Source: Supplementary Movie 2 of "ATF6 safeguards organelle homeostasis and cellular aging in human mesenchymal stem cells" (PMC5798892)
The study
The authors use CRISPR/Cas9 to inactivate ATF6, a transcription factor that starts out in the membrane of the endoplasmic reticulum (ER) and responds to ER stress, in human embryonic stem cells (H9). They differentiate these into mesenchymal stem cells (hMSCs) and test what ATF6 does in them.

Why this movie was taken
It is the ATF6−/− example in a pair; Supplementary Movie 1 shows ATF6+/+ hMSCs. Living hMSCs were transiently transfected with KDEL-mCherry, which labels the ER (shown in grey, a single channel), and plated on fibronectin-coated coverslips. They were filmed at 37 °C and 5% CO2 by TIRF structured-illumination microscopy, a high-resolution method that lights only about the lowest 100 nm of the cell, next to the coverslip. Single panel, 200 frames, 1 frame per second; the printed clock runs from 0 to 199 s. Scale bar 3 µm. The passage number of the cell is not stated.

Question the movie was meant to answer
What is the architecture of the ER in an hMSC without ATF6, and does it differ from that in a wild-type cell?

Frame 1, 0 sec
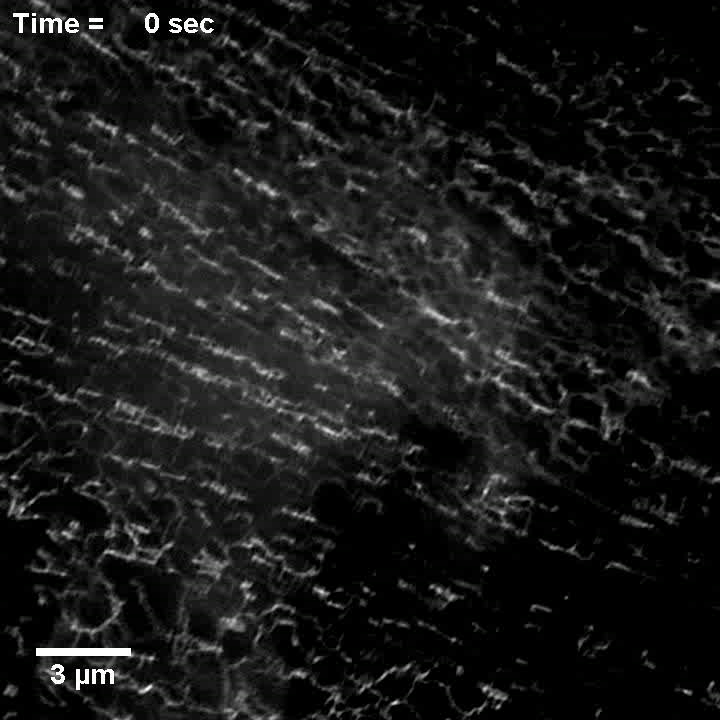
The ER is normally one continuous membrane system of sheets and tubules, where secretory and membrane proteins fold and lipids and calcium are handled. In other cells, reticulon-type proteins curve the tubules, atlastins fuse them into three-way junctions, and microtubules and their motors pull and anchor them. ATF6 normally senses folding stress in this membrane: it moves to the Golgi, is cleaved, and its freed cytosolic fragment switches on genes for chaperones and protein degradation; overexpressing it expands the ER (PMC5007532). The movie asks how the ER is organised without it. KDEL-mCherry fills the lumen, so the signal shows where the ER lies, not how stressed it is.

At the start, most of the basal ER of this ATF6-null cell appears as short, separate pieces. Through the middle of the view they line up in parallel rows about 1 µm apart, some paired like ladders, probably confined between actin stress fibres, which are unlabelled. On one flank, tubules do join into polygons roughly 1 µm across. The hazy central signal could be sheets or denser ER just above. Gaps between pieces need not be breaks, because tubules rising beyond about 100 nm fade from view. The wild-type cell of the pair looks very different: a dense, nearly continuous polygonal net with no such rows. That makes the broken, aligned pattern the candidate effect of ATF6 loss, though this is one cell against one.

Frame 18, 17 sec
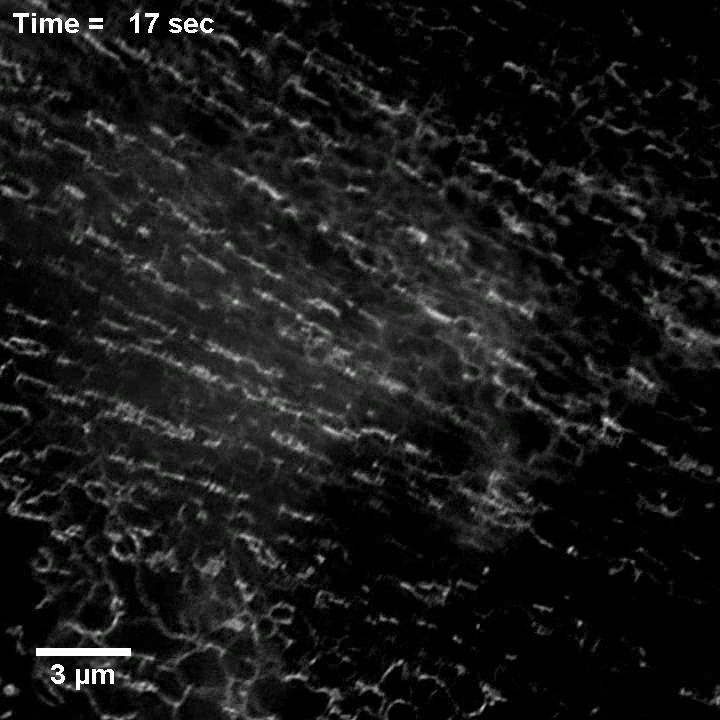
Over these 17 s the ER remodels quickly where it forms a polygonal network, yet stays in register where it lies in rows. On the flank beside the hazy centre, open polygons change shape within 3 s. By 17 s, several of their tubules have drawn together around a bright junction, and a rounder ER-free space has opened next to it. Near the opposite flank, small rings and larger polygons become clearer. In other cells, such changes come from junctions sliding, tubules fusing and motors pulling; a moving organelle or ER shifting in depth could also contribute.

The central rows keep their positions and direction while individual segments lengthen, break up or brighten. One ladder-like pair at the cell's side now reads as a narrow closed loop. This supports a stable physical constraint, probably stress fibres, with membrane still moving along the channels. Without ATF6, then, the ER can still reshape within seconds; whether its pace is normal needs the wild-type cell.

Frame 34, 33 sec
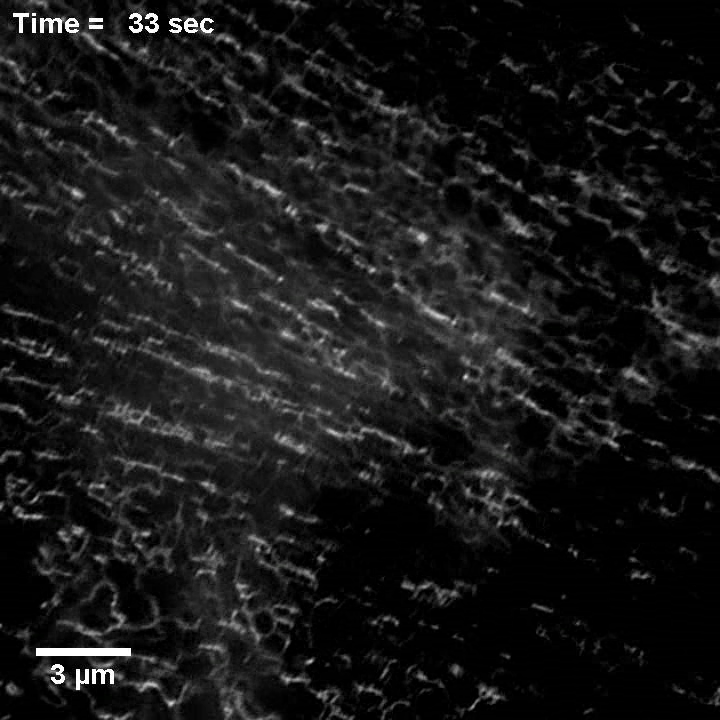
The polygonal ER keeps turning over its shape through this interval, while the rows hold their places. Beside the lower rows, a compact bright patch of ER, perhaps a small sheet or a knot of tubules, loosens into a finer, dimmer mesh between about 22 and 28 s. A small ring nearby loses its outline, and a long tubule bends and shifts sideways. A cluster of small rings at the edge of this region persists with altered outlines. Junction sliding and tubule fusion could produce these changes, and so could membrane moving out of the thin illuminated layer, since hazy signal replaces some polygons below.

In the rows, a ladder-like pair stays in its lane while its rungs change. The rungs may be short cross-connections, but they lie only about 0.3 µm apart, in a spacing and direction that the reconstruction also accentuates in the wild-type movie, so their details are less secure than the lane itself. The narrow loop noted at the cell's side now looks like fragmented parallel segments, so it was transient. On the opposite flank, tubules outline a persistent round gap more clearly, consistent with an unlabelled organelle. ER dynamics clearly continue without ATF6.

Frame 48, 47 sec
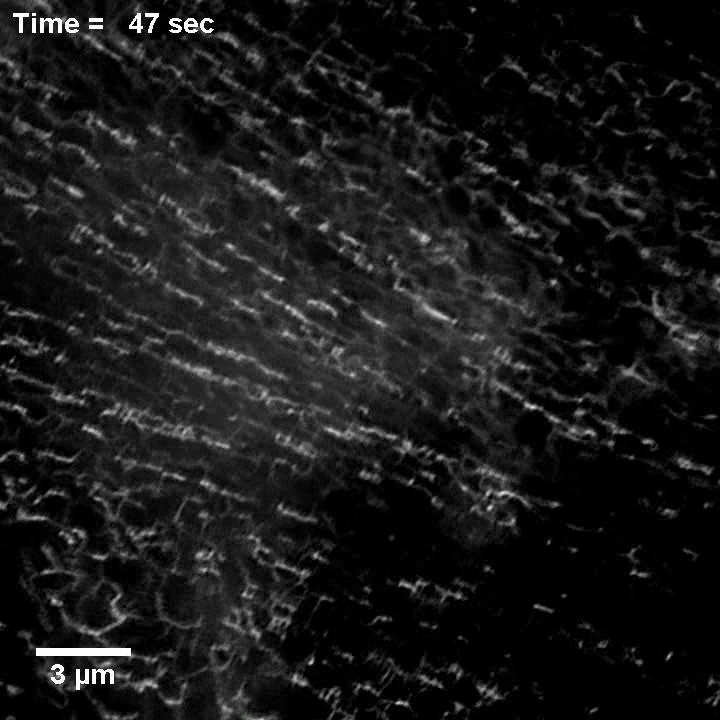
The ER in the polygonal flank trades straight links for curved ones over these 14 s. At 33 s a long tubule runs along the base of one large polygon and on toward its neighbour. By about 40 s that link is no longer visible, the polygon has become rounder, and the neighbouring tubule has bowed into a cup around an ER-free space that remains at 47 s. Loss of the link could be fission, retraction or lifting out of the thin illuminated layer. The rounding probably reflects membrane tension redistributing once an anchor shifts, or an unlabelled organelle pressing on the network. The nearby small rings that had persisted now lose their clear outlines and become a tighter tangle.

Thin tubules bend and shift where the network meets the rows, yet the rows themselves keep their lanes, and the ladder-like pair still has rungs. The contrast again favours local confinement over a cell-wide difference in ER motility, and it does not by itself reveal an ATF6 effect.

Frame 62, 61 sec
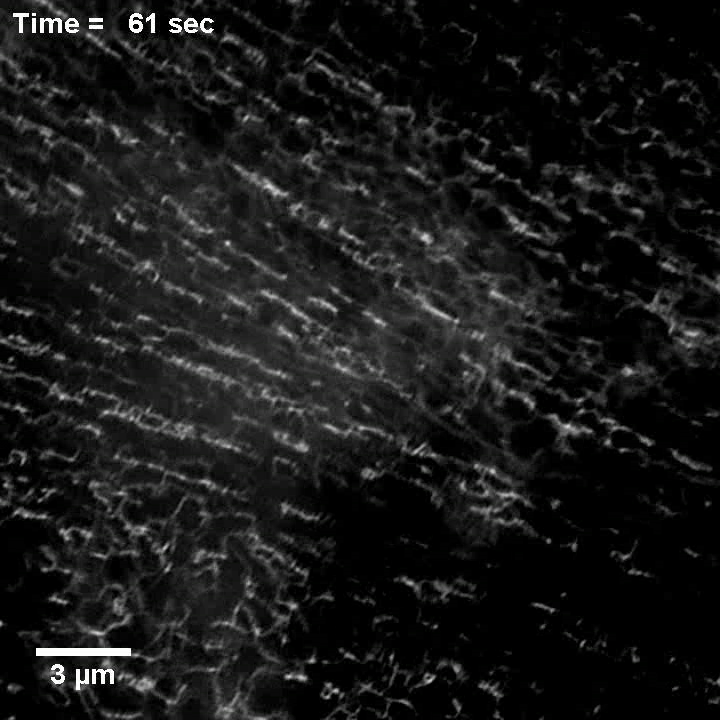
The polygonal ER loosens here by rearranging its junctions, while tubules only micrometres away stay put. The cup-shaped tubule beside the large polygon persists to about 49 s, loses its side walls by about 55 s so that only a basal arc remains, and by 61 s its ER-free space is crossed by finer mesh. That fits an organelle moving off or membrane filling in, so the cup was a brief arrangement. The large polygon's side wall is already curling inward by 49 s and tightens into a small knot by 61 s, perhaps a tubule whose far attachment slipped, leaving slack membrane. Next to the cup, the tangle of tiny rings opens into longer, branching tubules by 61 s, as expected if short links are lost or junctions slide apart, though a depth shift could contribute.

One straight tubule near the rows holds its place throughout, probably tethered or under tension, perhaps along a microtubule. The rows and the ladder keep their lanes. This ATF6-null ER therefore mixes anchored and labile membrane locally. The wild-type net also has lasting tubules beside links that re-form, so the mixture itself is unlikely to be the effect of losing ATF6.

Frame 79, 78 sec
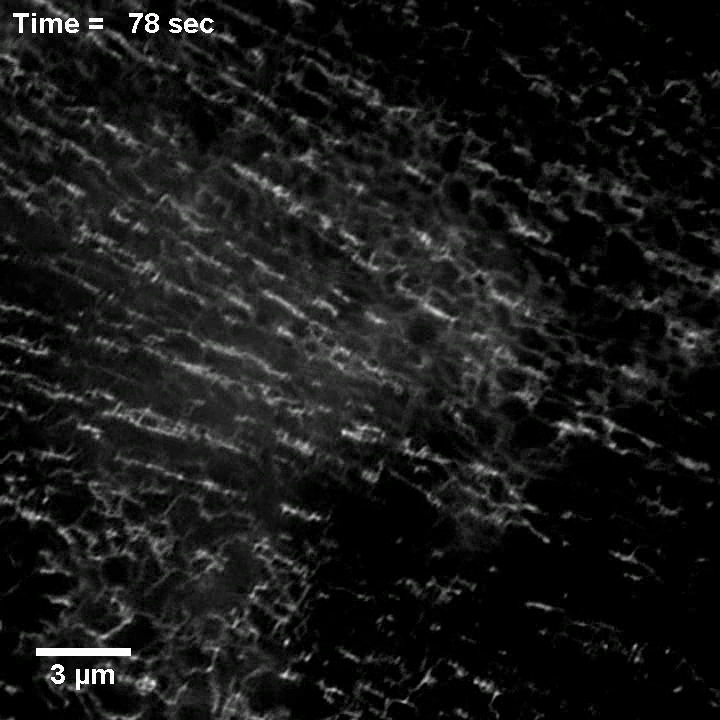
The ER at the flank-side edge of the hazy centre opens and re-knits its mesh, while bright segments a micrometre or so away stay put. A round, ER-poor space emerges in the haze by about 67 s, beside one straight bright segment, and remains at 78 s. Because it lasts, it is probably more than flicker: an unlabelled organelle may have pressed in, or a sheet-like area may have thinned or lifted out of the illuminated layer. Around it, fine rings become easier to resolve, suggesting that some of the haze is dense tubular mesh rather than continuous sheet.

Nearby, faint, long parallel tubules visible to about 64 s give way to curved, branching mesh, consistent with lost tethering or a depth shift. At the end of a lower row, a thin segment becomes a compact, bright ladder by about 72 s and keeps its place, so membrane can gather locally without leaving its lane. The rows otherwise hold, again pointing to local constraint rather than a demonstrable ATF6 effect.

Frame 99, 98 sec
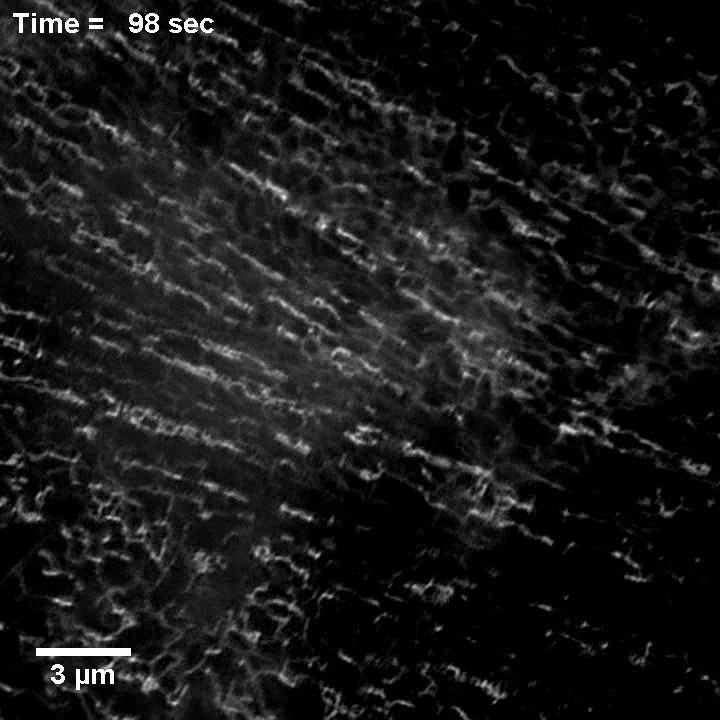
The ER cluster just beyond the lower rows pulls its loose mesh into a tighter, more connected arrangement while its neighbours hold position. At 78 s it is a set of separate, roughly parallel tubules with fine links. Around 91 s membrane gathers in a bright knot on its upper side. Between 92 and 93 s a bright, spindle-shaped swelling fills a thin stretch of the row leading into the cluster, so that by 95 to 98 s row and cluster read as one nearly continuous band. Membrane flowing along a tubule into a local bulge or small sheet would fit, as would membrane settling into the illuminated layer; the one-second onset does not separate the two.

At the cell's side, a bright row segment bends into a hook by about 89 to 92 s and becomes a compact clump by 94 s, so the lane again outlasts the shape of its contents. The compact ladder keeps its place but opens toward a ring. The round space in the haze broadens until about 88 s; afterwards a faint strand crosses it, yet it stays darker than its surroundings to 98 s. It has therefore lasted at least half a minute, which favours a resident organelle or ER held deeper there over a passing one. The ER-free area below stays empty, suggesting lasting exclusion or ER lying deeper there.

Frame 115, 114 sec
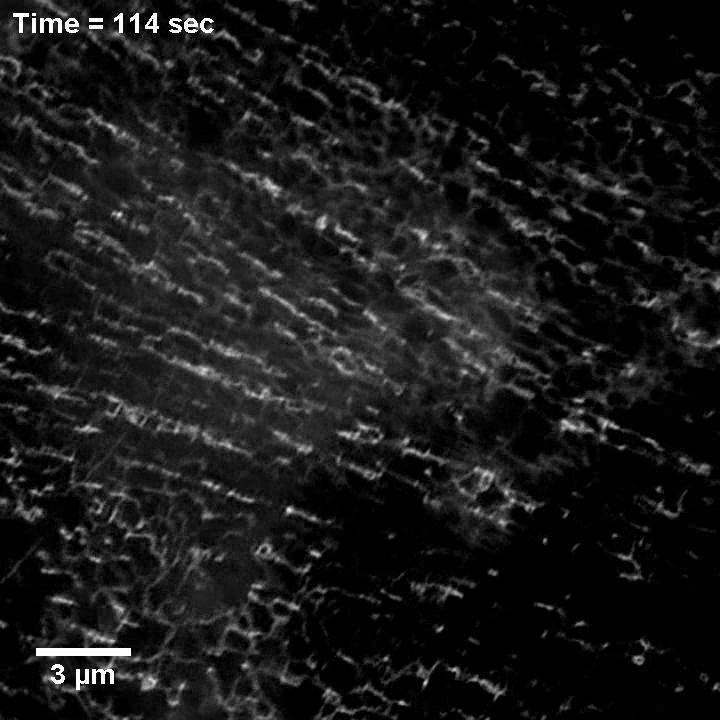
The ER sends thin tubules across its own lanes here, while the lanes hold. Between the lower rows and the polygonal network, a fine, straight tubule faintly visible by about 101 s becomes clear by about 105 s, running steeply between neighbouring rows for some 2.5 µm, and is still there at 114 s. A similar one lies at the cell's side. Such straightness suggests tension along an unlabelled microtubule, so the row direction does not bind all ER; a tubule settling into the illuminated layer would look similar.

Just beyond the lower rows, the cross-linked tangle opens into a ring around an ER-free space, divided by a strut, by about 109 s, and the swollen band leading into it shrinks or lifts away. An organelle pressing in, or junctions sliding apart, could do this. In the polygonal flank, tubules now edge a smooth, dim patch, perhaps a small sheet or deeper ER. The ladder keeps its lane. Without ATF6, tubule extension and ring formation apparently still proceed.

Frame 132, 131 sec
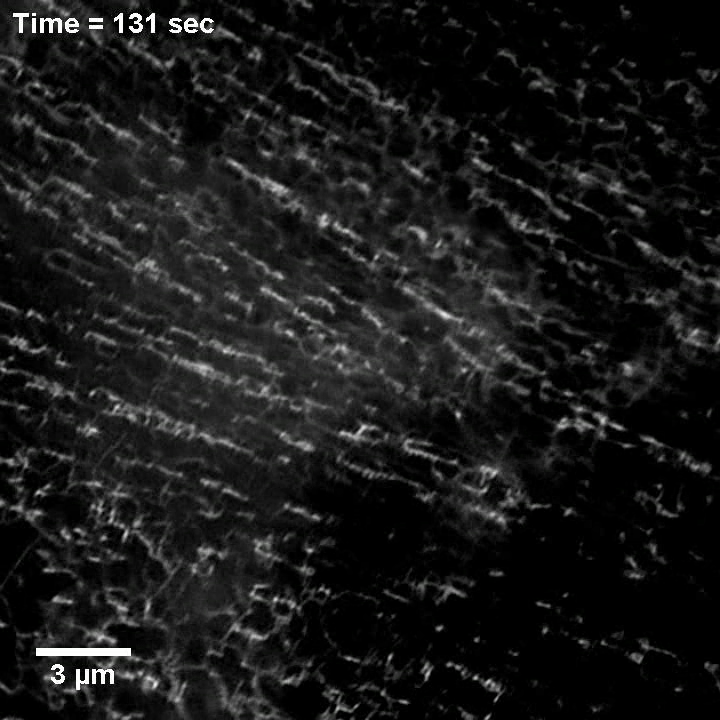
The polygonal ER re-routes its tubules along a straight, slanting path beside the smooth dim patch. At 114 s a wavy tubule descends along this side of the patch. By 117 s a straighter one lies beside it, and by about 120 s that arrangement has fragmented. From 122 s a straight tubule again runs along much the same slant, shifting sideways by up to about 0.3 µm, and by 125 to 128 s a second tubule from the neighbouring mesh meets it at a junction that is still there at 131 s. Its lower end carries a bright spot from about 121 s. Similar straight tubules lay here at about 67 and 91 s, so reuse of one direction suggests membrane drawn along an unlabelled microtubule and then fused into the network, though re-entry into the illuminated layer could look similar.

At the patch's edge, a neat small ring becomes more angular by 117 s but remains a closed ring at 131 s, so this small mesh is fairly stable. The curved tubule along the patch's base breaks up and then spans again by about 127 s. The fine tubule crossing the rows persists, strengthening the case for tethering, and the ladder stays in its lane. ER without ATF6 can still rebuild connections within seconds.

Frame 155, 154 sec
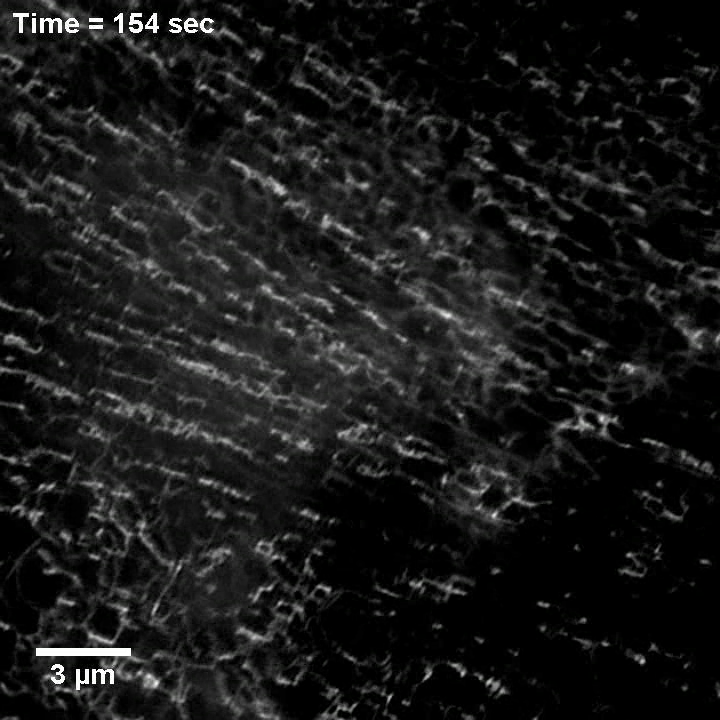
The polygonal ER keeps using the slanting path beside the dim patch and strengthens its connection there. The straight tubule is hard to follow at about 135 s, is back by 139 s, and still carries the bright lower end it had before. By 154 s it reads as two closely parallel strands, while the branch from the neighbouring mesh has become a longer, more continuous tubule meeting its upper end. Repeated return to one line strengthens the case for an unlabelled microtubule track; the bright end could be membrane gathering at a tip or contact, or settling closer to the coverslip.

Just beyond, tubules close into a sharp polygon by 142 s that lasts to 154 s, so some meshes are stable for at least 12 s. At the cell's side, the straight tubule keeps its course with only a slight bend, while by 154 s a second, fainter strand leaves it and curves around an ER-free space. That looks like a new branch being drawn out, or one coming into the illuminated layer, rather than the first tubule losing tension. The fine tubule crossing the rows becomes kinked and less distinct at the end, but the ladder stays in its lane.

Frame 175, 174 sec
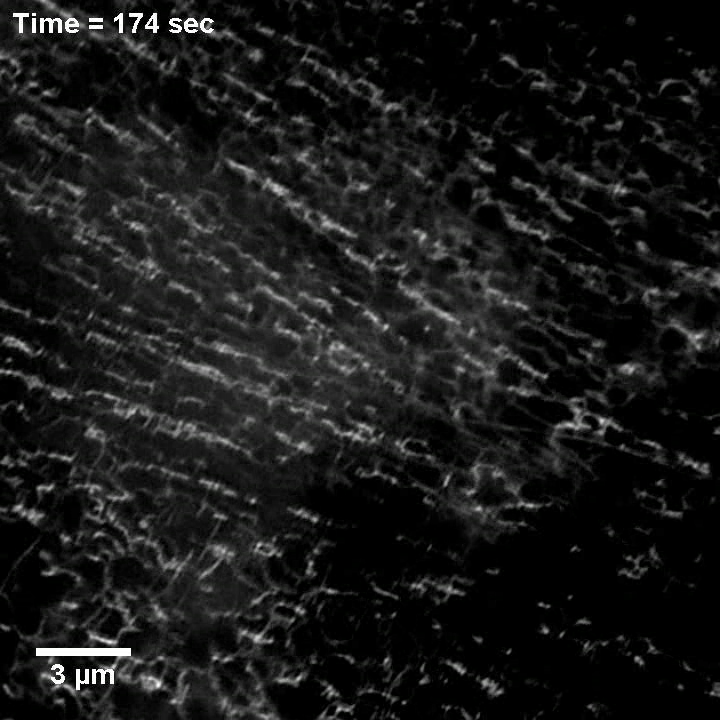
The ER at the far edge of the hazy centre extends fine, straight tubules and bridges a gap between two bright pieces of network. At 154 s a cross-linked junction cluster and an outlying row lie apart. Long, faint tubules run from the haze toward the cluster's lower side from about 164 s and are clearest at 170 to 171 s, and from 171 s thin strands span the gap to the row. Growth along unlabelled microtubules, followed by fusion, would fit, but tubules settling into the illuminated layer would look the same, and overlap alone does not prove a joined lumen. The cluster itself stays put, probably anchored.

The ring beyond the lower rows, which has enclosed an ER-free space since about 109 s, loses its inner strut by about 162 to 166 s, so two compartments open into one larger space that remains at 174 s. An organelle held in a loop of ER whose cross-link gives way would fit. In the polygonal flank, the slanting tubule beside the dim patch breaks at about 158 to 160 s, is drawn out again by 168 to 172 s and is fainter at 174 s, so the track is used intermittently, while the sharp polygon remains, reshaped. At the cell's side the curved strand fades by about 170 s and the straight tubule from which it left is still in place.

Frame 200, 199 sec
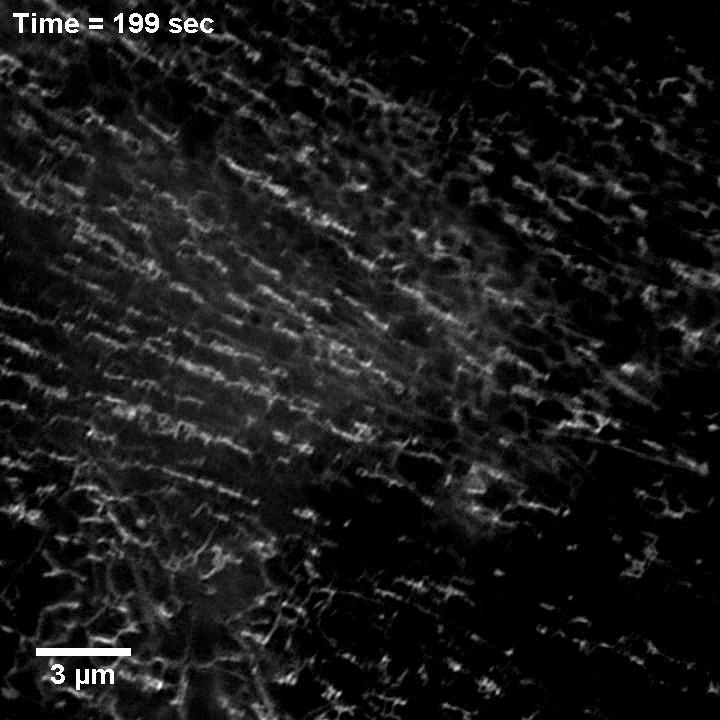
The ER at the far edge of the hazy centre withdraws its long, fine tubules and reverts to a mesh of curved, branching links. The faint tubules running toward the junction cluster are still present at 178 s but fade over the next 8 s or so, and by 199 s that area holds mostly short, irregular strands. Retraction after losing a microtubule contact would fit, as would lifting out of the illuminated layer. The cluster stays put, and a thin strand still spans toward the outlying row, so that bridge may be a real connection. Membrane around the neighbouring ER-free space changes outline but keeps enclosing it, which favours a resident organelle.

In the polygonal flank, the slanting tubule beside the dim patch is clear again at about 186 s, and a tubule crosses between steep, straight strands below the patch. The rows have kept their lanes throughout the 199 s. This ATF6-null ER therefore combines a lasting aligned, broken-up layout with labile tubules. The wild-type cell also remodels within seconds, changing about as much over 10 s, but its basal ER stays a nearly continuous net without such rows. The visible difference is thus in architecture rather than in pace; one cell of each kind cannot show how general it is.

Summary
The basal ER in this ATF6-null hMSC, traced by KDEL-mCherry, is mostly broken into short pieces. Across the middle, segments and ladder-like pairs lie in parallel rows about 1 µm apart, probably confined between unlabelled stress fibres; on one flank, tubules join into polygons. From 0 to 199 s the rows kept their lanes while segments brightened, broke up and changed shape.

The polygonal ER changed within seconds. A cup-shaped tubule around an ER-free space was present at 47 s and had broken up by 61 s. A fine tubule ran across the rows by about 105 s. A straight tubule repeatedly occupied one slanting path, clearest at about 122–131, 139–156, 168–172 and 186 s. Long tubules at the edge of the hazy centre appeared from about 164 s and faded after 178 s. In other cells, motors, microtubules and atlastin fusion drive such changes; movement out of the thin illuminated layer could mimic some of them.

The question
With its wild-type partner, the movie gives a clear but small-sample answer: the architecture differs. The ATF6+/+ cell shows a dense, nearly continuous polygonal net without rows. Traced the same way, visible pieces are shorter without ATF6 (length-weighted median about 1.0 against 2.3 µm), with more free ends (4.0 against 2.7 per µm) and less than half the tubule length per area. The difference is not plainly one of pace, since both patterns change by similar amounts over 10 s.

This is one cell of each kind, perhaps imaged in different regions. Only about the lowest 100 nm is lit, so ER lifted from the coverslip would also look broken; lumen continuity, sheet content and total volume remain unknown. More cells matched for passage and reporter level, deeper imaging, and photobleaching to test luminal continuity are needed.

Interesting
The cell with FOS knocked down (Supplementary Movie 4) also shows broken, aligned ER, while its mock control (Movie 3) keeps a net. ATF6 binding to SRF has been reported to matter for serum induction of c-Fos (cited in PMC5007532), so ATF6 may shape the ER partly through FOS. My confidence is moderate; restoring FOS in ATF6-null cells would test it. Fragmentation could involve too little fusion, because blocking atlastin fragments the ER or leaves long, unbranched tubules (PMC5021524), but nothing here reports atlastin.

The rows outlast their contents (0–199 s), so the cytoskeleton may set the layout. I am confident the rows persist, but only moderately that stress fibres confine them. Co-imaging F-actin, then inhibiting ROCK or myosin, should disperse the rows if so.

Tubules return to one slanting line, suggesting a microtubule used intermittently (moderate confidence; depth changes could look similar). Labelling microtubules, with low-dose nocodazole, would test this.

ER-free spaces differ in lifetime: the cup broke up within about a minute, while the ring beyond the lower rows enclosed a space from about 109 to 199 s. These could be passing and resident organelles. My confidence is low, because nothing else is labelled; two-colour imaging with mitochondrial or lysosomal markers would identify them.

